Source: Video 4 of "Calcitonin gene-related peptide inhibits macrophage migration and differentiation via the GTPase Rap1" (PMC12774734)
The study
The authors culture bone marrow-derived macrophages (BMMs) from 6-week-old male C57BL/6J mice and test whether calcitonin gene-related peptide (CGRP), released by sensory nerves, affects their movement, shape and differentiation. They also use a rat tooth replantation model.

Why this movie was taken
It is one of two live-cell movies of the control group (Videos 4-5), made for comparison with CGRP-treated cells (Videos 1-3). Live imaging accompanied fixed-cell staining of actin and vinculin. The cells are BMMs without CGRP. The image is greyscale, with no fluorescent marker described; the live-imaging method is not stated. A white-bordered box shows a magnified area and covers part of the wider field; it is in different places in the first and last frames. The red arrow marks one BMM chosen by the authors. The movie is described as 20 seconds long, which may be playback time; frame interval and real duration are not given. No clock or scale bar is visible in the supplied frames.

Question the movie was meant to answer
How do control macrophages behave over time, in position, shape and cell protrusions?

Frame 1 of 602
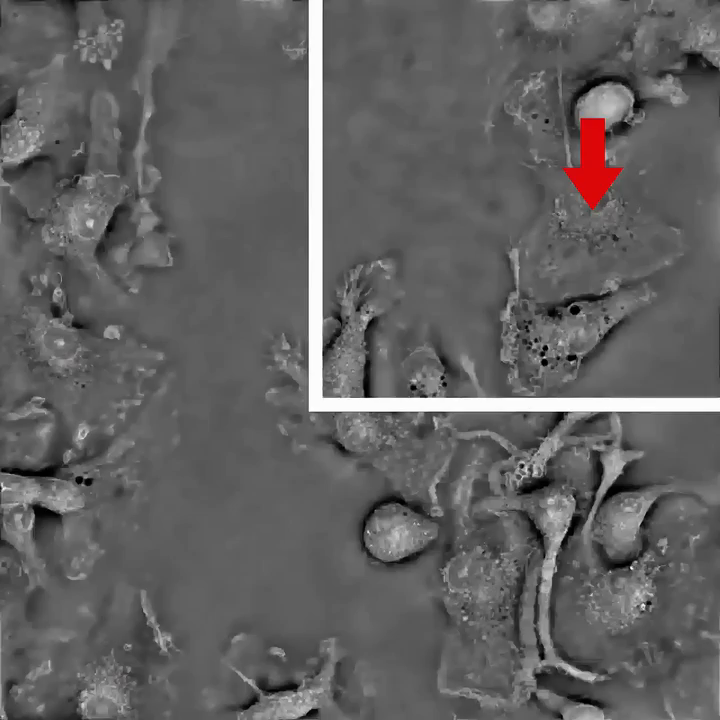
These bone marrow-derived macrophages are crawling cells that attach to the dish and keep remodelling their actin. In macrophages generally, branched actin pushes out thin lamellae and ruffles, podosomes and other vinculin-containing adhesions grip the surface, and myosin pulls the rear in. CGRP acts elsewhere through a CLR/RAMP1 receptor that raises cAMP [PMC13256775], which can alter actin and adhesion. No CGRP is present here, so the movie probes the baseline: how far these cells travel, and how much they reshape, unprompted.

The macrophages in the box start attached and mixed in shape. The arrowed one is spread so thinly that its margin almost merges with the background, with granules and small dark vesicles gathered at one side of a broad, smooth lamella. Its neighbour is thicker and holds larger dark, round bodies, perhaps vacuoles or macropinosomes; lipid is also possible in this unlabelled view. A third ends in a frilled fan that suggests active protrusion, and one is compact and rounded, probably weakly spread, though a single frame cannot exclude detachment or division. Cells cut by the box's border do not continue on the other side, so the surrounding field, with its long processes crossing neighbours, probably comes from another moment and shows only the range of shapes. Movement cannot be judged yet.

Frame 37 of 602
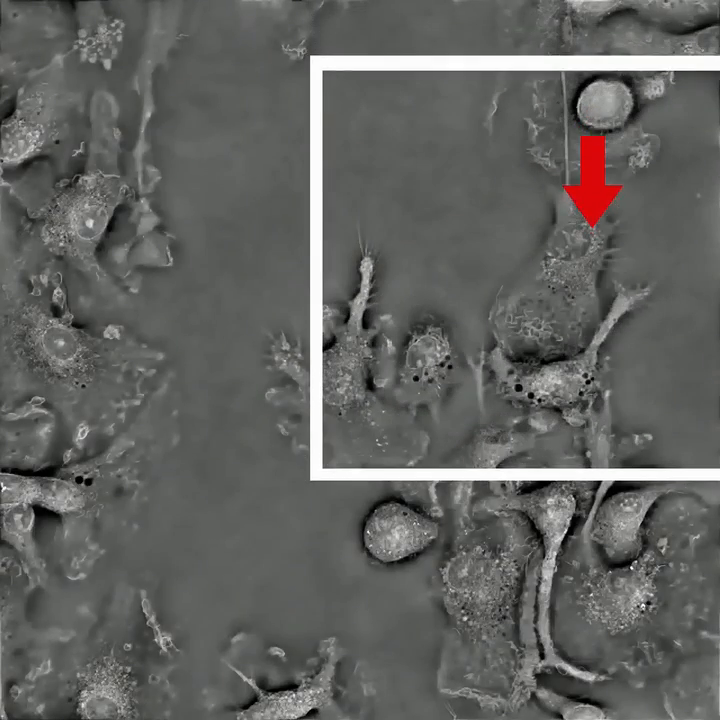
The arrowed macrophage has pulled in much of its broad lamella and become elongated, with a narrow neck and a rounded lobe pressed against its vacuolated neighbour. Fine hairs stand on the flank where the lamella used to spread, so they are probably retraction fibres, left where the membrane withdrew but adhesions held. Wavy ridges on the lobe look like actin-driven ruffles. Its granular centre has shifted less than a cell length relative to the nearby rounded cell, so reshaping outweighs travel so far. The neighbour narrows into a compact body with a slender arm and keeps its dark bodies, while another macrophage's frilled fan gives way to a single filament-tipped process.

These changes appear in one step after a run of unchanged images, probably between acquired time points, so their order and speed are unknown. Cells outside the box keep their shapes; if that field is a held image, their stillness says nothing about motility.

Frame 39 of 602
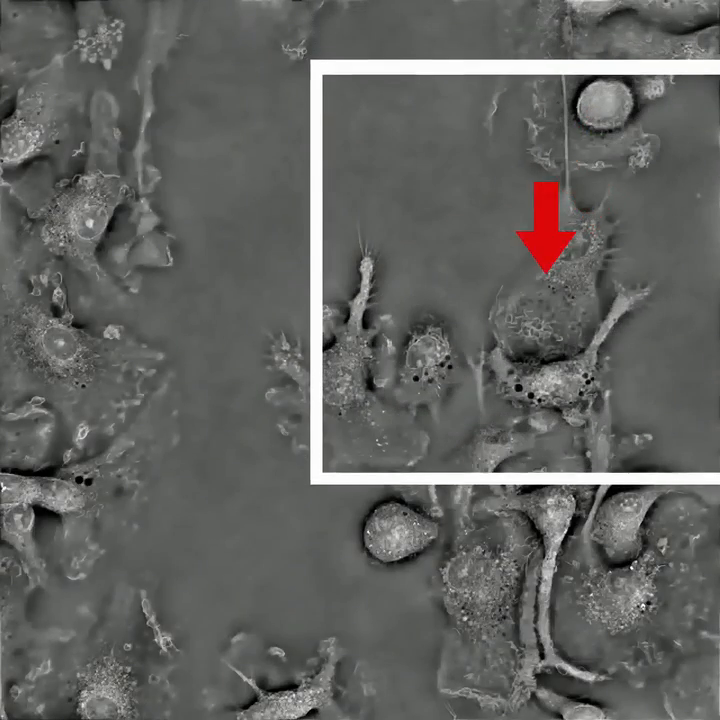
The macrophages do not visibly change over this interval. The arrowed cell's ruffled lobe, granular centre and flank hairs, and its neighbour's slender arm and dark bodies, all stay put; this is probably still the same acquired time point, so it says nothing about how stable the cells are.

What is new is the view of the arrowed macrophage's narrow end, previously hidden under the marker. Its margin bows inward between two pointed corners, one running into a long, thin strand that passes the rounded cell. In adherent cells, an arc like this usually forms where actomyosin tension pulls membrane inward between surviving adhesions, so these corners are probably anchored. With the flank hairs, that supports the retraction reading and suggests this end is trailing while the ruffled lobe leads, although the strand might belong to another cell. A thin, ridged sheet also lies beside the rounded cell, but whose it is cannot be told.

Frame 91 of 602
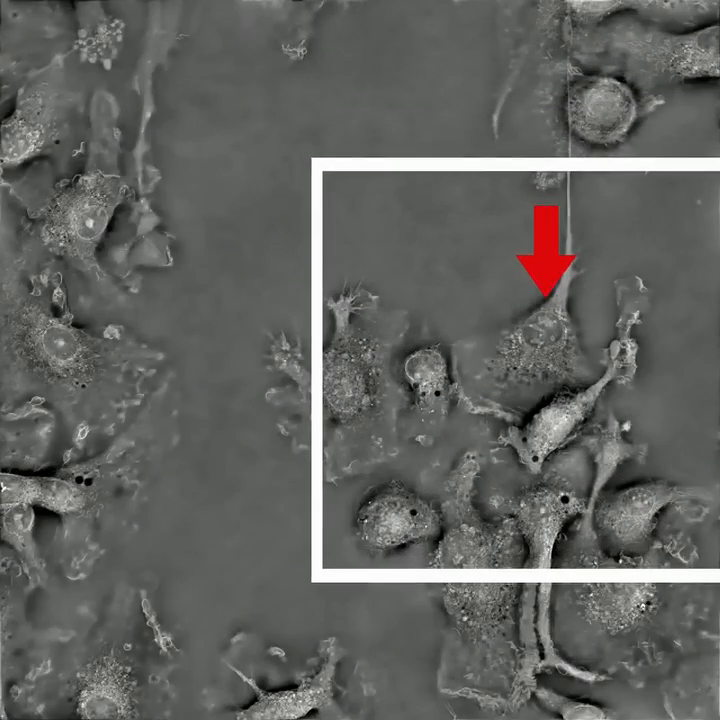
The arrowed macrophage has polarized and moved its body toward the side where its ruffled lobe had spread, so travel now joins reshaping. Its nucleus lies about two nuclear diameters farther from the rounded cell, with granules gathered ahead of it, and the body tapers smoothly into the long strand. That supports the strand being its own tail, still anchored far behind. The inward-bowed arc and most flank hairs are gone, probably because those adhesions released and myosin pulled the rear in. The ruffled lobe has given way to a flatter, granule-rich front with faint margins.

The vacuolated neighbour is now a spindle with a frilled, knobbly arm and a slender opposite process, and shows fewer dark bodies. Fusion, shrinkage, expulsion or a focus change could explain that. Another macrophage's filament-tipped process has shortened and splayed.

All this appears in one step, then holds. The rounded cell looks different outside the box than it did inside, supporting a held outer image rather than a real change.

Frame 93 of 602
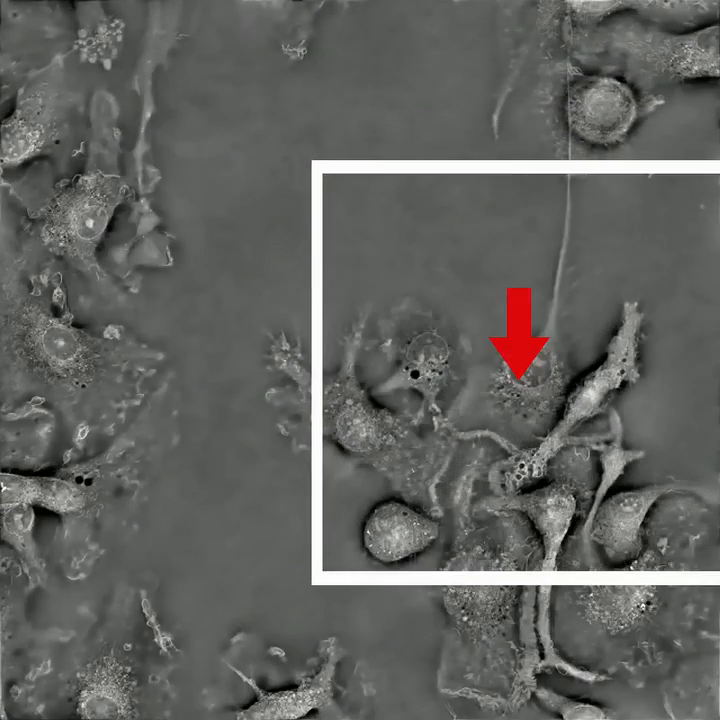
The arrowed macrophage keeps travelling the same way, so its polarity has persisted through another step. Its nucleus sits roughly one nuclear diameter farther along, with granules still clustered ahead of it, while its tail is longer and thinner. The front is therefore probably gaining ground faster than the rear adhesion releases, drawing the tail out under tension. The body looks flatter and its leading margin is too faint to trace.

The vacuolated neighbour has straightened, and its thickest part has shifted toward its formerly frilled arm. Many bright-rimmed dark bodies now crowd the opposite end. Their reappearance argues against simple permanent loss; new macropinosomes, vacuole swelling or refocusing could explain it.

A nearby compact macrophage has spread a thin lamella around its nucleus, whereas another's splayed process has thinned as its body moved away. These control cells thus spread and retract out of step, suggesting local, cell-by-cell control. All changes again arrive in one jump, so rates remain unknown.

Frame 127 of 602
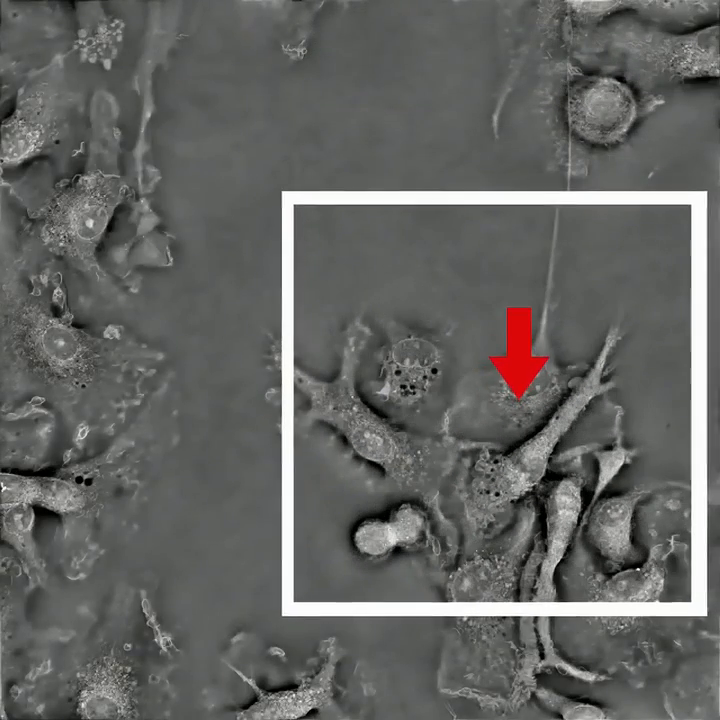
A macrophage in the lower part of the group appears to be dividing: its single, drop-shaped body has become two bright, rounded lobes joined at a pinched waist. This fits late cytokinesis, in which cells round up and an actomyosin ring constricts the middle. No chromosomes are resolved, so two touching rounded cells cannot be fully excluded. If it is division, these control cells are proliferating as well as crawling; marrow macrophages commonly do so under M-CSF.

The vacuolated neighbour has reversed its asymmetry. Its bulk now lies toward the end holding the dark bodies, which has spread into a ruffled lobe, while the opposite arm has thinned to a point with fine side hairs, probably a new tail. The arrowed macrophage still trails its anchored strand, but its granular centre has advanced little. Its left-hand companion has stretched from a compact body into a branched spindle. All this again arrives in one jump, so the duration remains unknown.

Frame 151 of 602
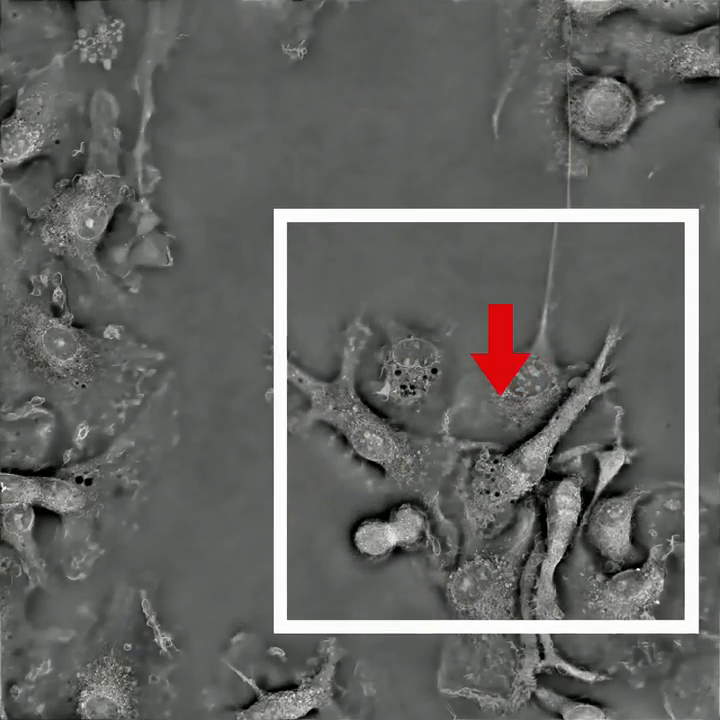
The macrophages do not visibly change over this interval. The two rounded lobes stay joined and the vacuolated neighbour keeps its new tail, but this is probably one held time point, so it neither confirms division nor shows that any cell has paused.

The arrowed macrophage's nucleus is now exposed. It sits just ahead of the broad base of the long strand, which merges with the cell body, strengthening the tail reading. Granules cluster on the far side of the nucleus, and a smooth, faint lamella spreads beside them toward the small vesicle-bearing cell. This rear-nucleus, forward-granule order fits a polarized crawling cell; in many such cells, myosin and nucleus-linked actin hold the nucleus back while organelles gather in front. The patchy nuclear texture could be chromatin or nucleoli, but image compression makes it unreliable, so it gives no evidence of mitosis.

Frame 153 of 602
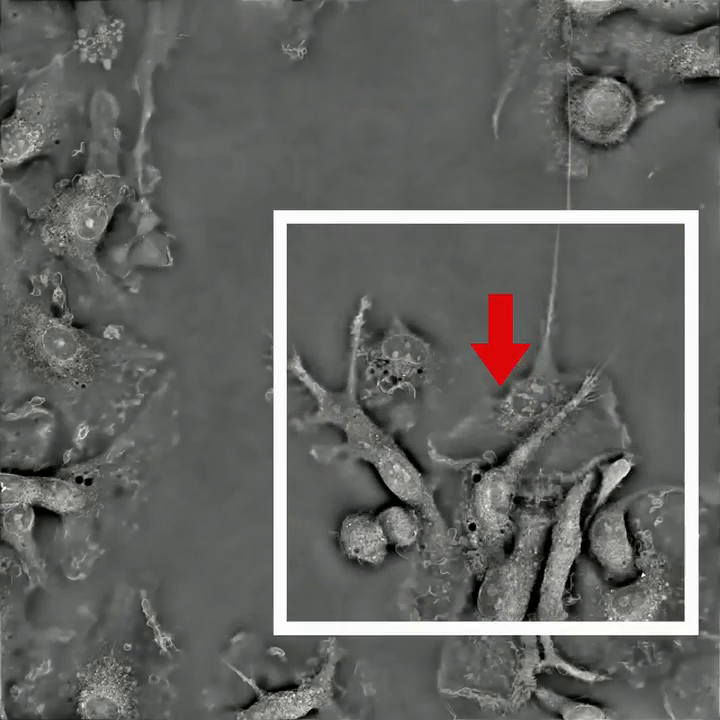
The presumed dividing macrophage now looks like two daughters: the bright waist between its lobes has shrunk to a narrow contact, and each half has become a separate, granular sphere. This strengthens the cytokinesis reading, although a residual bridge cannot be resolved and the halves look unequal, perhaps because they differ in height or spreading.

The arrowed macrophage has advanced about half a nuclear diameter, its tail still attached. A broad, thin sheet with ridged side margins now fans out on both sides of the vacuolated neighbour. It is probably the arrowed cell's lamella, its front edge previously too faint to trace, passing over or under that neighbour.

The neighbour has pulled in its ruffled lobe and thinned its tail, leaving splayed tip filaments, probably retraction fibres. It shows fewer but larger dark bodies, which favours vacuole fusion, though refocusing remains possible. Its left-hand companion has moved its nucleus away from its thinning branches. All of this arrives in one jump.

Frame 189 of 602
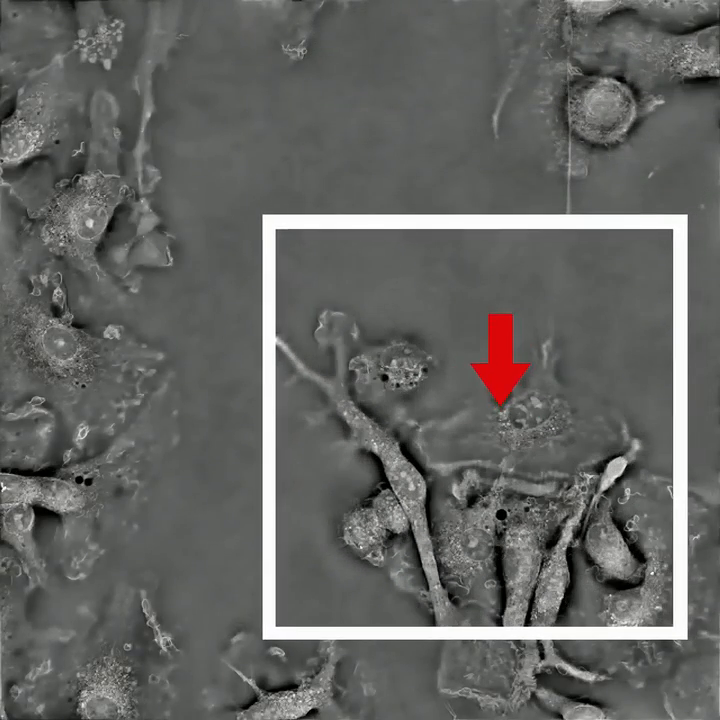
The arrowed macrophage has released its rear. The long strand has gone from the magnified view, leaving a short, wrinkled stub behind the nucleus, so the last tail adhesion probably let go and the tail recoiled, although it could have snapped instead. The nucleus has moved only about a third of its diameter, so releasing the tail did not bring a large forward lurch. With the neighbour's tail no longer crossing it, the broad sheet runs from the nucleus to a ridged edge against the lower cells, strengthening its identity as this cell's lamella.

The vacuolated neighbour has probably withdrawn that tail and flattened into a granular, spread cell with one prominent dark body, which again favours vacuole fusion. The larger presumed daughter has put out small frills along its free edge, as expected when cells re-spread after division. The smaller one still looks compact and is now partly covered by their former branched companion, which has slimmed into a long spindle, one branch ending in a ruffled paddle. All of this arrives in one jump.

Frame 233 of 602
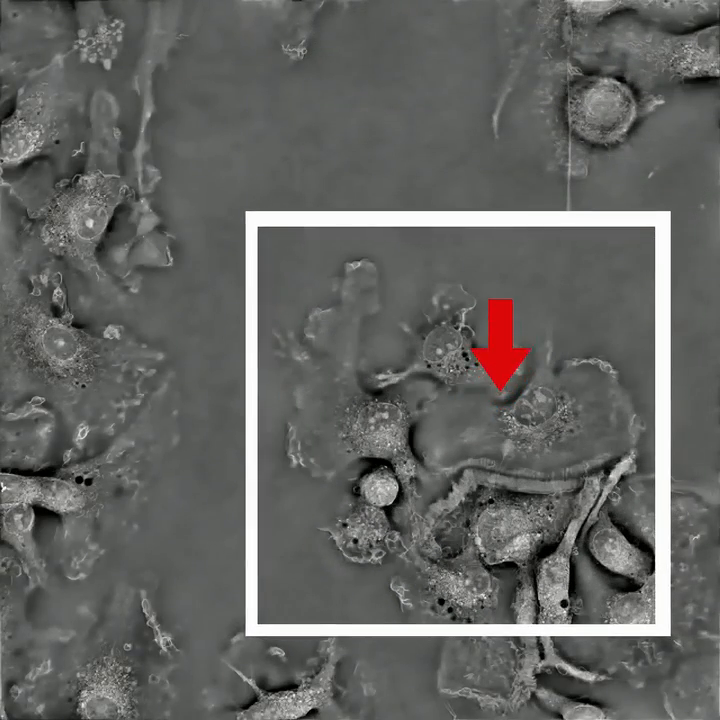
The arrowed macrophage has switched from travelling to spreading. Its nucleus has barely moved relative to the cells below, yet its lamella now bulges out to both sides and back past the nucleus, with a frilled, probably actin-rich margin on one side of the former rear. After the tail released, contractile signalling there may have fallen, letting the rear protrude. Contact could also be stopping the front: its border with the lower cells has become a longer, thicker ridged band, perhaps folded ruffles, though overlapping cells could look the same.

The long spindle beside it is gone, and a broad, ruffled cell with a granular nuclear region occupies that place, probably the same macrophage spread flat. The small vesicle-bearing cell now shows its nucleus and a frilled lobe. Near the presumed daughters, one cell is frilled and vacuolated, another smooth and round, so re-spreading is uneven if these are they. The vacuolated neighbour can no longer be followed confidently. All this arrives in one jump.

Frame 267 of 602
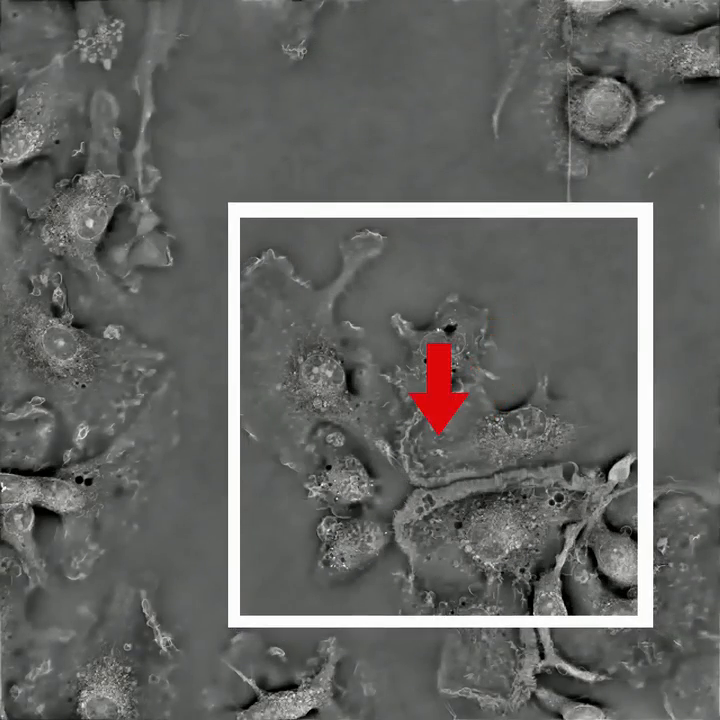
The arrowed macrophage has taken back its newest protrusion and now ruffles on the opposite flank. The frilled margin beside the former rear is gone, and the edge behind the nucleus bows inward again, as myosin tension would produce. On the other side, toward the presumed daughters, wavy parallel ridges line the lamella and are probably actin ruffles folding back. The nucleus has shifted only a fraction of its diameter, so the cell is redistributing protrusion more than travelling.

The macrophage below has flattened into a broad, vesicle-rich cell. The ridged band continues around its free side, so I would now assign the band mainly to this cell, rather than to the arrowed cell as earlier notes suggested. Their lamellae meet or overlap there without obvious mutual withdrawal.

The smooth, round presumed daughter is now granular and frilled, consistent with delayed re-spreading. The broad cell above it has fanned outward, while its blunt lobe has narrowed into a ruffle-tipped stalk. These changes arrive in one jump, then hold.

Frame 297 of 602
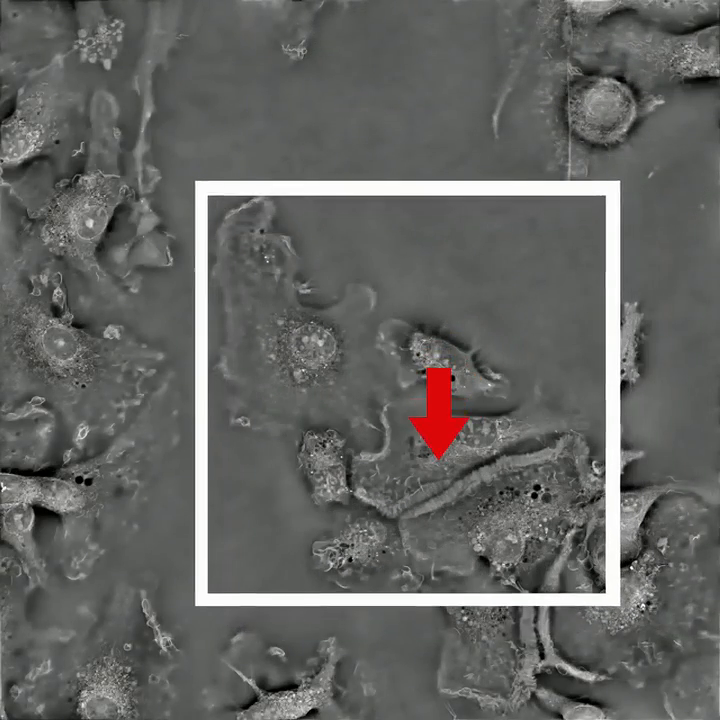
The arrowed macrophage has started to move toward the flank that was ruffling. Its lamella now reaches the nearer presumed daughter with an angular, ridged edge, and its nucleus has shifted the same way by more than half its diameter relative to the cell below. Ruffling there probably marked the new front before the body followed, while the straight margin behind the nucleus looks held under tension.

The ridged band now slants up close to the arrowed nucleus and no longer wraps the lower cell's end nearest the daughters. It still curls around that cell's other end, so it probably remains the lower cell's ruffled front, pushing against or over its neighbour.

The small vesicle-bearing cell has contracted into a thicker wedge, its edge scalloped between fine spikes, probably retraction fibres. The broad cell has shortened its stalk to a blunt lobe while extending a wide, smooth arm elsewhere. The presumed daughters have moved apart. All of this arrives in one jump, then holds.

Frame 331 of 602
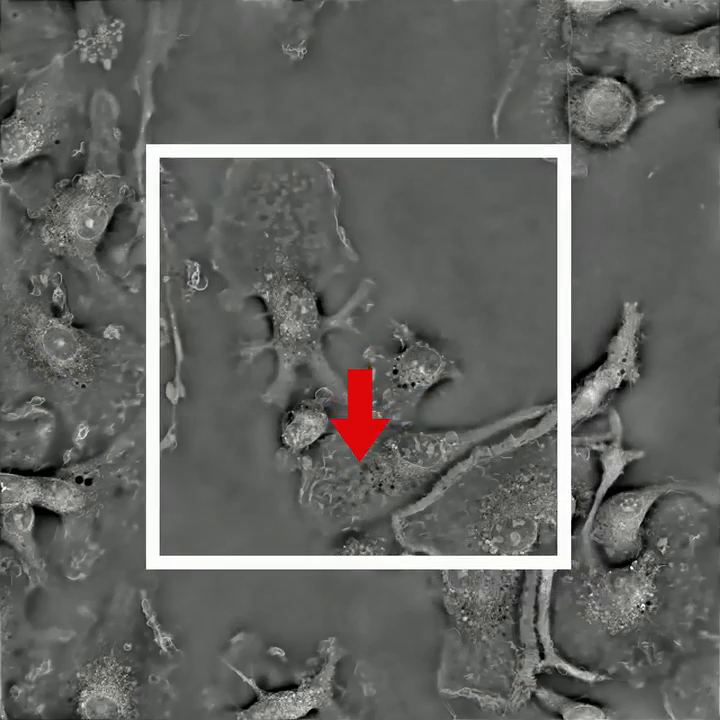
The arrowed macrophage is crawling again. Its nucleus has moved by about its own diameter toward the flank that ruffled earlier, while the lower cell's nucleus has stayed almost in place. Its lamella has advanced too, its front surface covered in short, curved ruffles and with granules and small dark vesicles ahead of the nucleus. A long, straight strand now trails from the opposite side, probably a new tail stretched between the advancing body and surviving adhesions. Its apparent link to a process outside the box cannot be trusted, as that field is held.

The ridged band again curves around the lower cell's end nearest the daughters, which strengthens its assignment to that cell. The nearer presumed daughter has rounded and shifted beside the arrowed cell's front, perhaps pushed, though it could have moved itself.

The broad cell has polarized, keeping a wide lamella on one side while its body narrows into branched arms, probably retracting between adhesions. All of this arrives in one jump, then holds.

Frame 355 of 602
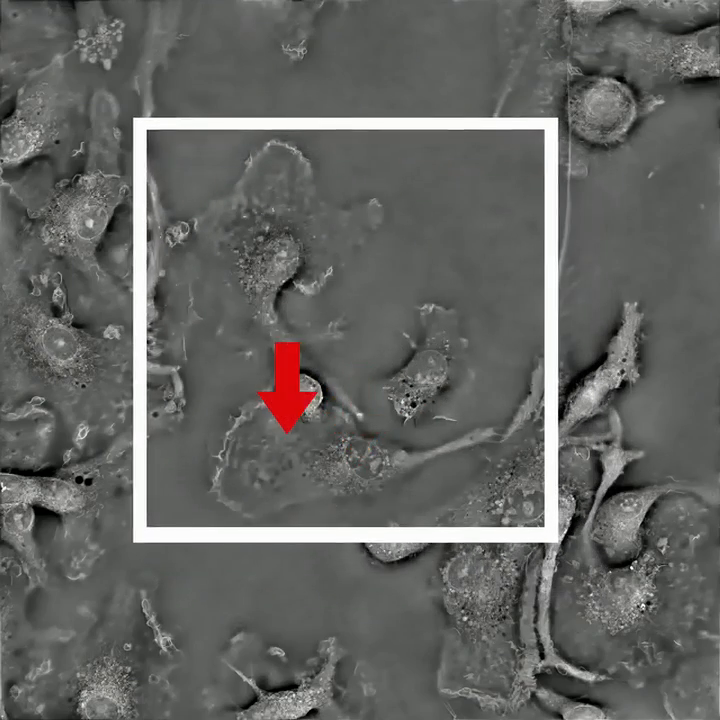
The arrowed macrophage is now in its clearest crawling form. A broad lamella has pushed past the rounded neighbour and ends in a frilled, crescent-shaped edge, probably driven by branched actin. Granules sit between that edge and the nucleus, which has advanced more than its own diameter relative to the lower cell's, and a thick process tapers away behind. Front, body and tail thus line up along the direction it began to ruffle earlier. The tail's frilled far end may belong to the lower cell, whose long ridged band has gone, probably withdrawn or flattened.

The broad cell has moved toward its lamella by more than a nuclear diameter and lost most of its branched arms, leaving a trailing stalk and faint remnants, which supports the retraction reading. The small vesicle-bearing cell has elongated around a nearly stationary nucleus, with a frilled protrusion opposite its vesicles. The nearer presumed daughter, the rounded neighbour, has become a smooth sphere, reversing its re-spreading; weak adhesion, injury or another division could explain that. The other presumed daughter can no longer be followed at the edge of the view. All of this arrives in one jump, then holds.

